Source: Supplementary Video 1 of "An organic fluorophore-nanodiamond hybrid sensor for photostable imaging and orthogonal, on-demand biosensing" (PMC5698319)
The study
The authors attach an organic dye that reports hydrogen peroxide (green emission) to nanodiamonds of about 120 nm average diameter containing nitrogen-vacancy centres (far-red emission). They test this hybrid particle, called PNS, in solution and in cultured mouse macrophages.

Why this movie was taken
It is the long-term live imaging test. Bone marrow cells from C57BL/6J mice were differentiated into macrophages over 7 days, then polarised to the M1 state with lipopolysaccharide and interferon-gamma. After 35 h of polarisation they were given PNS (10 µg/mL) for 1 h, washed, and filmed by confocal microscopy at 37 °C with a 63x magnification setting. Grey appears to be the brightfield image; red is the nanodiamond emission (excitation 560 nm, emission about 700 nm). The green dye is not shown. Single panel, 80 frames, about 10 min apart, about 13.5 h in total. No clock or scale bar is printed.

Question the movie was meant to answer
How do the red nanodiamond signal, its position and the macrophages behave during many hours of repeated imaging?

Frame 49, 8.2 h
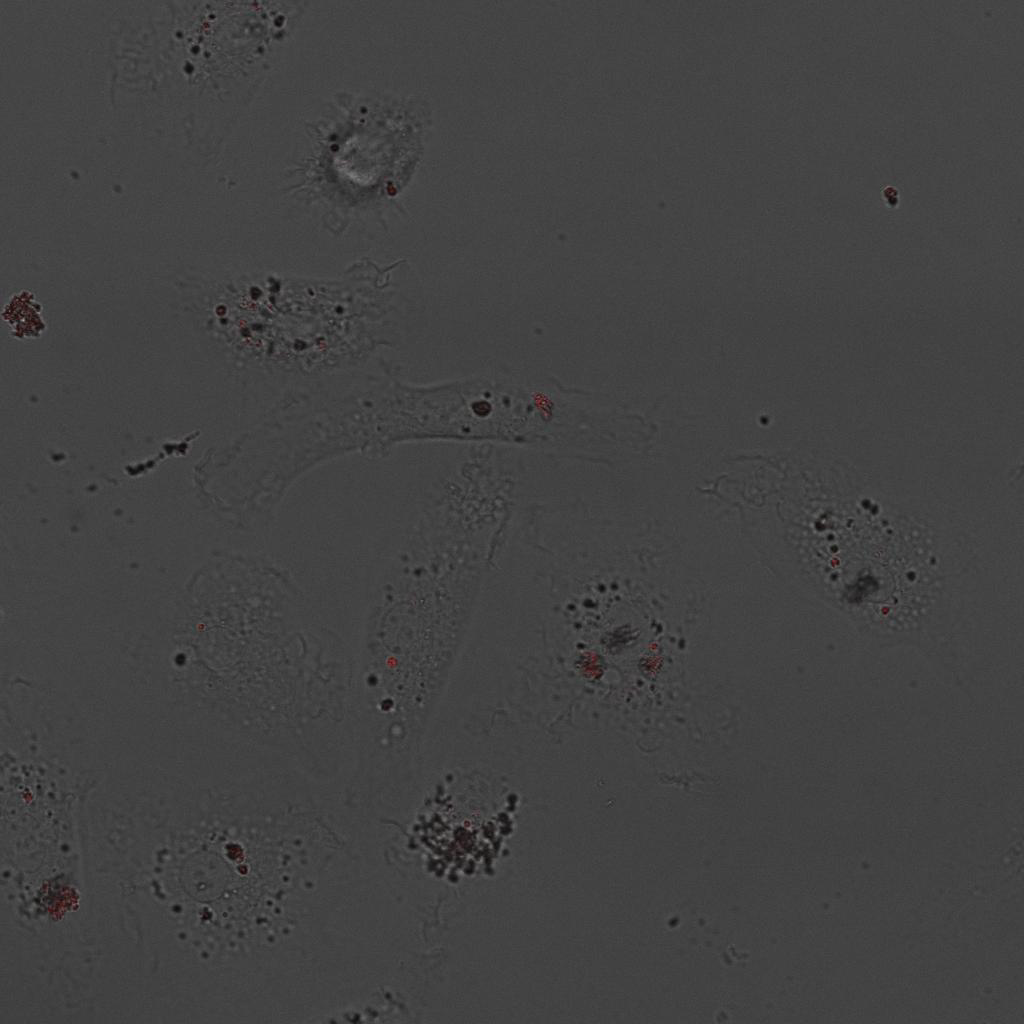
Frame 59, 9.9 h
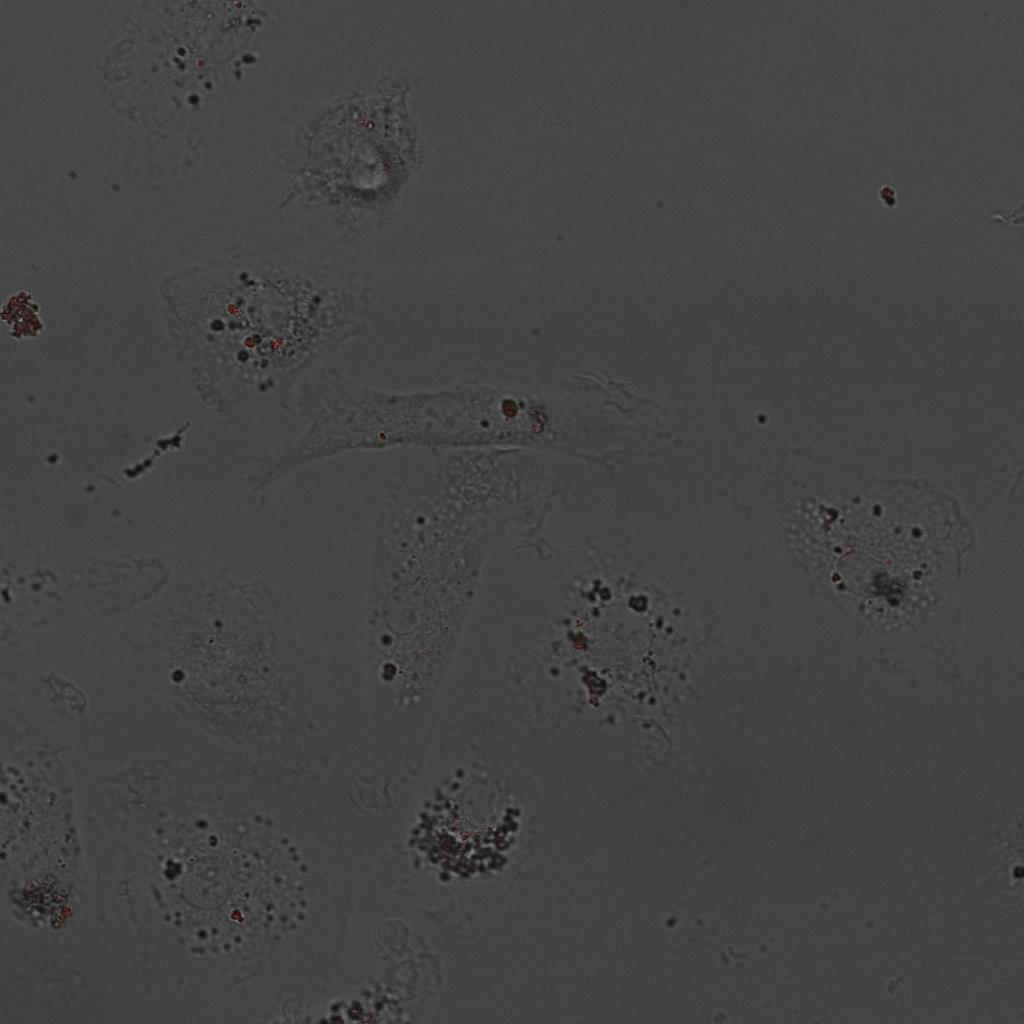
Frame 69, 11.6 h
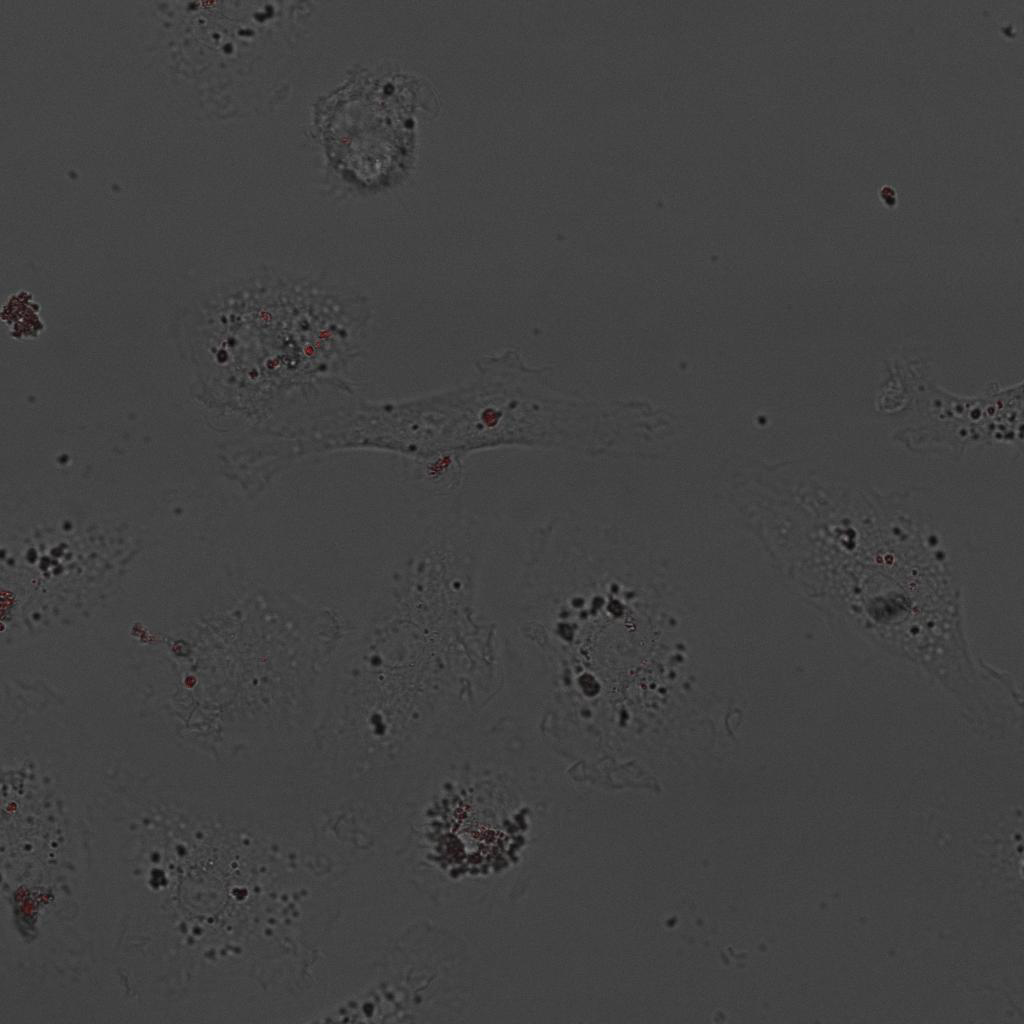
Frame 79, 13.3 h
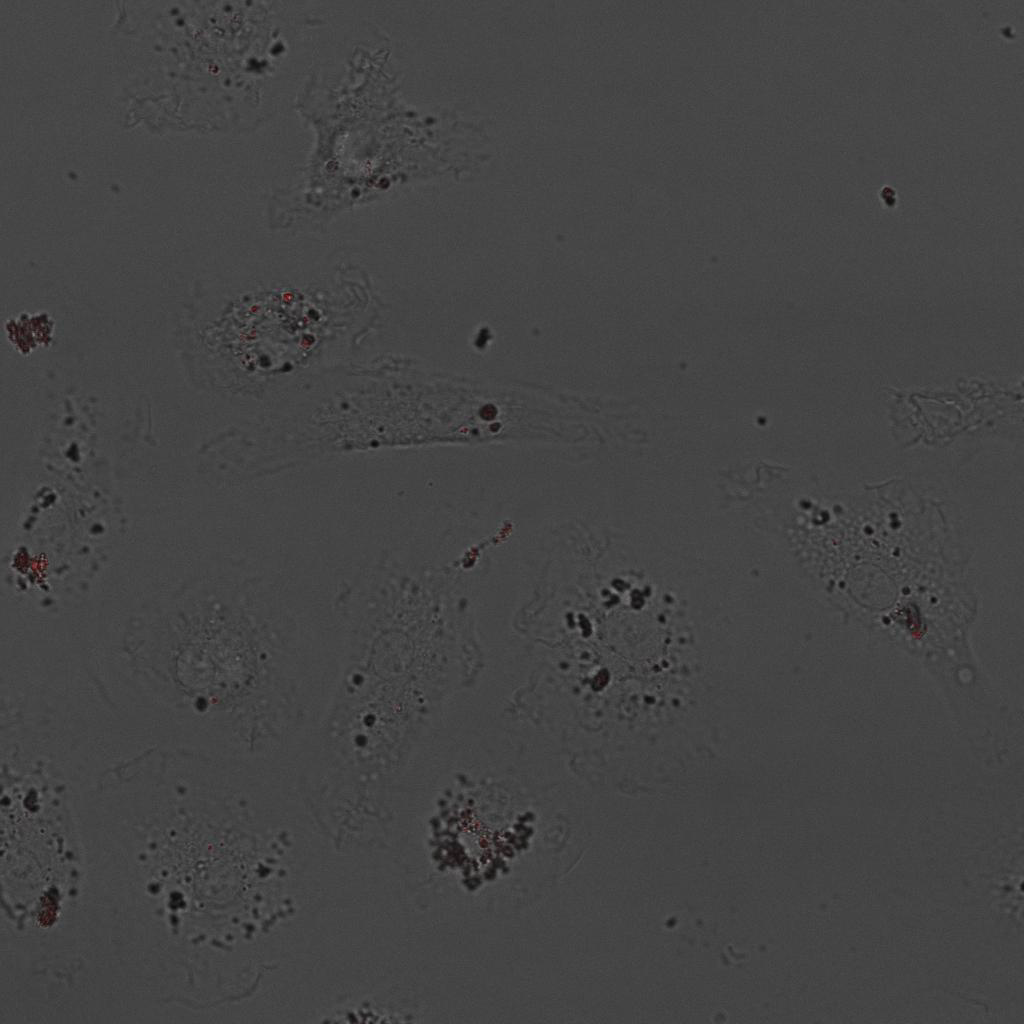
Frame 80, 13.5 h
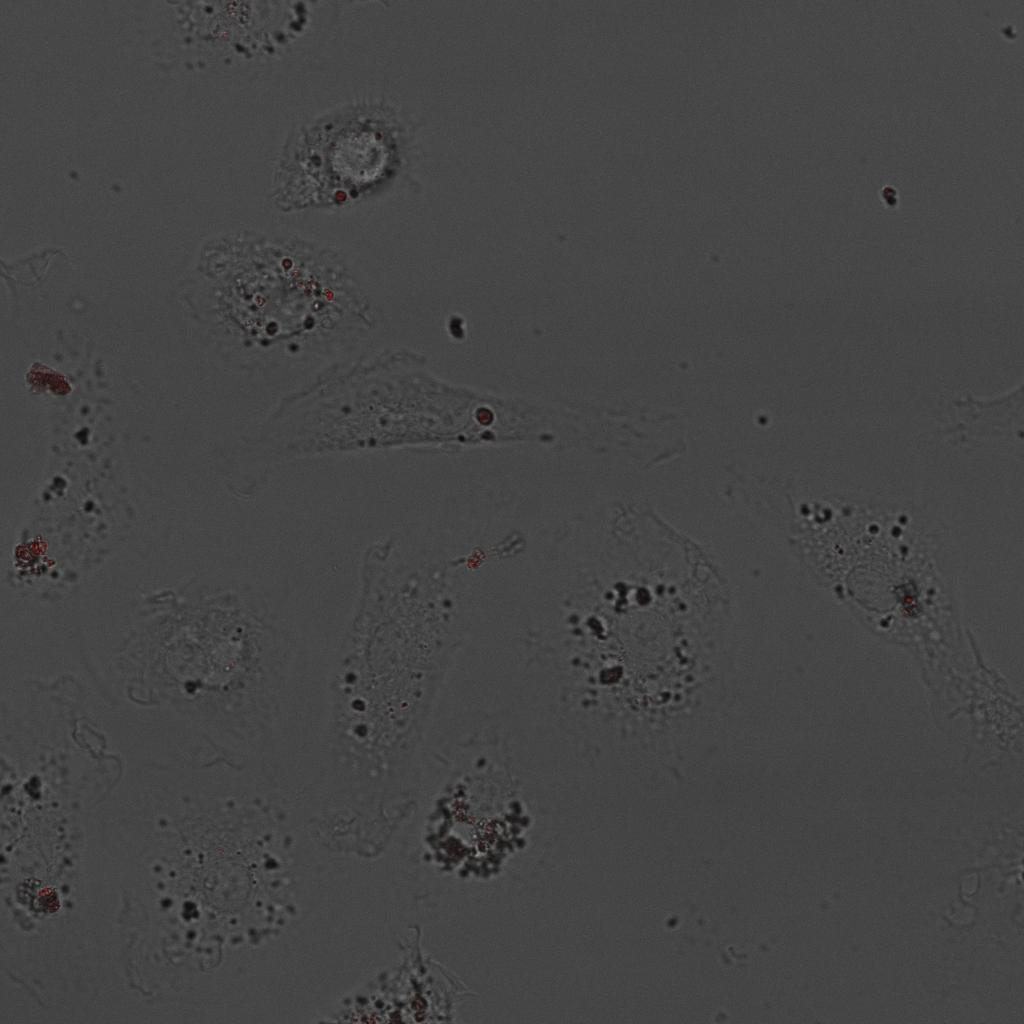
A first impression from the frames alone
Nanodiamond cargo stops travelling at about the time it compacts and loses emission. Seen: from 2.2 to about 8.7 h the loose, grainy, emitting aggregate curves around the nucleus, splits and regroups. By about 9.9 h it has become a ring of solid dark bodies with almost no emission. The largest body then keeps nearly the same place beside the nucleus in every sampled frame to 13.5 h, although the cell margin keeps ruffling. The notes describe compaction and dimming but not the arrest. Established: phagosomes and lysosomes move on dynein and kinesin, and maturation changes their motility. Inference: cargo may pass from a mobile, loosely tethered stage to an immobile, condensed lysosomal stage. Motor loss, docking, crowding, or settling of dense diamond-filled organelles are all possible. A change of focus could explain the dimming but not easily the lateral arrest.

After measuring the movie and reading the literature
Nanodiamond clumps darken and park beside nucleus
In one macrophage, loose glowing nanodiamond clumps turned within about an hour into solid dark lumps that hardly glowed, and the largest then stayed beside the nucleus for over three hours, but in the one neighbouring cell measured the same way a lump kept circling the nucleus for more than two hours after turning solid, so becoming compact does not by itself stop movement.

The deciding tests, depth sections with membrane, lysosome and motor labels, cannot be run on this movie, so the cause is untested. What can be tested is whether the change is real and whether compaction and arrest go together.

In the central macrophage the description holds. Through about 8.7 h the cargo is a set of loose, grainy, red-speckled masses that bend around the nucleus, lie over it, split and regroup. Between frames 54 and 61 they turn one after another into smooth, very dark bodies; red pixels fall from 828 to under 80 and strongly dark area rises by about half. The largest then stays at the lower left of the nucleus: displacement over 40 min drops from 20-31 px to 6 px and its bearing stays within 15 degrees, against 46-75 before. Stage jitter is 0.4 px and the debris shows no focus step at that time.

The inference that compaction stops transport is weaker. By eye, compaction occurs at different hours in 4 of 4 cells followed, partly in two. In the only second body measured against its nucleus, in the bottom-left cell, directed motion continued after compaction: 126 degrees in 2.4 h and 26 px per 40 min, then slowed. So arrest came with compaction in 1 of 2. Its single steps, however, were no larger than those of the parked central body (p=0.81), and its loose and compact steps did not differ (p=0.21), so the evidence is the direction of travel, not step speed. Emission also separates from compaction: the spindle cell's compact body is still red late.

Fading is probably partly optical, but the references are split: two debris pieces on the glass are dark and non-red, two stayed red, and those two lost nearly half their red pixels in the last quarter. A loose cluster beyond the spindle cell's margin shows that some loose cargo may be outside; this was seen in one cell only.

The paper uses the movie to show stable emission; Fig 4, the figure of this experiment, plots only averaged red intensity, and the text read, Figs 3 and 5 and the Supporting Information do not describe compaction or arrest. The nearest paper opened, PMC5719076, already shows large phagosomes going to the nucleus and staying; motility-maturation coupling (PMC9512794) and surface-connected holding of agglomerates (PMC3843813) are known. What remains is a live, hours-late loose-to-compact change that is not tied to parking, on two measured bodies. The finding is a modest new case of known behaviour.

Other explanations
1. Compaction itself ends motor transport (first reader), about 0.15. For: timing in the central cell; single-step size in the bottom-left compact body equals that of the central one (p=0.81). Against: that body moves in one direction for 2.4 h after compaction, 126 deg and 26 px per 40 min, 1 of 2 tested.

2. Focus change, or single bodies sinking without structural change, about 0.25. For: red is focus-sensitive; late fall of red on glass A and B; whole-frame red falls near f59. Against: glass edge contrast has no step at f54-61 (A 0.563 to 0.593, D 0.192 to 0.179), cells switch at different times, sharp outlines, and lateral arrest needs another cause. Sinking of single bodies is not excluded.

3. Loose aggregates on the surface or in surface-connected pockets until sealed in, about 0.3 as a contributor (overlaps the best reading, so figures do not sum to 1). For: in 1 of 4 cells (spindle) a loose red cluster lies beyond the margin at f66-70 and past the cell end at f72. Against: no membrane label; not seen in the central cell.

4. Bleaching, under 0.05. Red persists elsewhere to the end; paper reports none. The late fall on the glass debris is the only measurement in its favour.

5. The whole cell becoming static, about 0.05. Margin ruffles and the nucleus still shifts about 8 px per frame, marking error included.

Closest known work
Nearest: PMC5719076 (opened, passages): bead phagosomes of 2-3 um in macrophages go to the nucleus, with well-defined end positions and passive phases there; 1 um ones leave in 82%. Same: large cargo ends parked beside the nucleus. Differs: rigid IgG beads over minutes, no loose-to-compact change, no hold of hours. Left as new: only the hours-late loose-to-compact change seen live and its separation in time from parking, on 2 measured bodies.

PMC9512794 (opened, passages): phagosome maturation rate is coupled to motility. Differs: beads, minutes, no late arrest with compaction.

PMC3843813 (opened, passages): agglomerates held in a macrophage surface-connected compartment. Differs: hydroxyapatite, chiefly electron microscopy, no later compact, parked stage in the passages read.

Not opened, titles/abstracts only: PMC3908945 (lysosome transport versus diameter), PMC8787390 (nanodiamonds aggregated in cells by optical force), PMC12120995 (nanodiamonds and primary macrophages).

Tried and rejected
First static-object windows missed the debris by about 26 px because sheet labels were included; redone in a check. Automatic component tracking merged neighbours and gave compact steps of 10.7 px against 15-16 loose (p=0.008); replaced by local centring on hand seeds, then nucleus-relative. Mask overlap at 10 min hardly changed (0.39-0.49 before, 0.47-0.57 after), so the effect shows only over longer intervals. Laboratory-frame motion of the spindle compact body (median 25.6 px) looked like refutation, but by eye its nucleus moves with it (offset roughly 40-60 px), so it was counted neither way. Rejected: repeated frames (smallest mean difference 3.0), stage drift, bleaching. Brightfield background fell from 121 to about 70, mostly before f20, too early to make the f54-61 change.

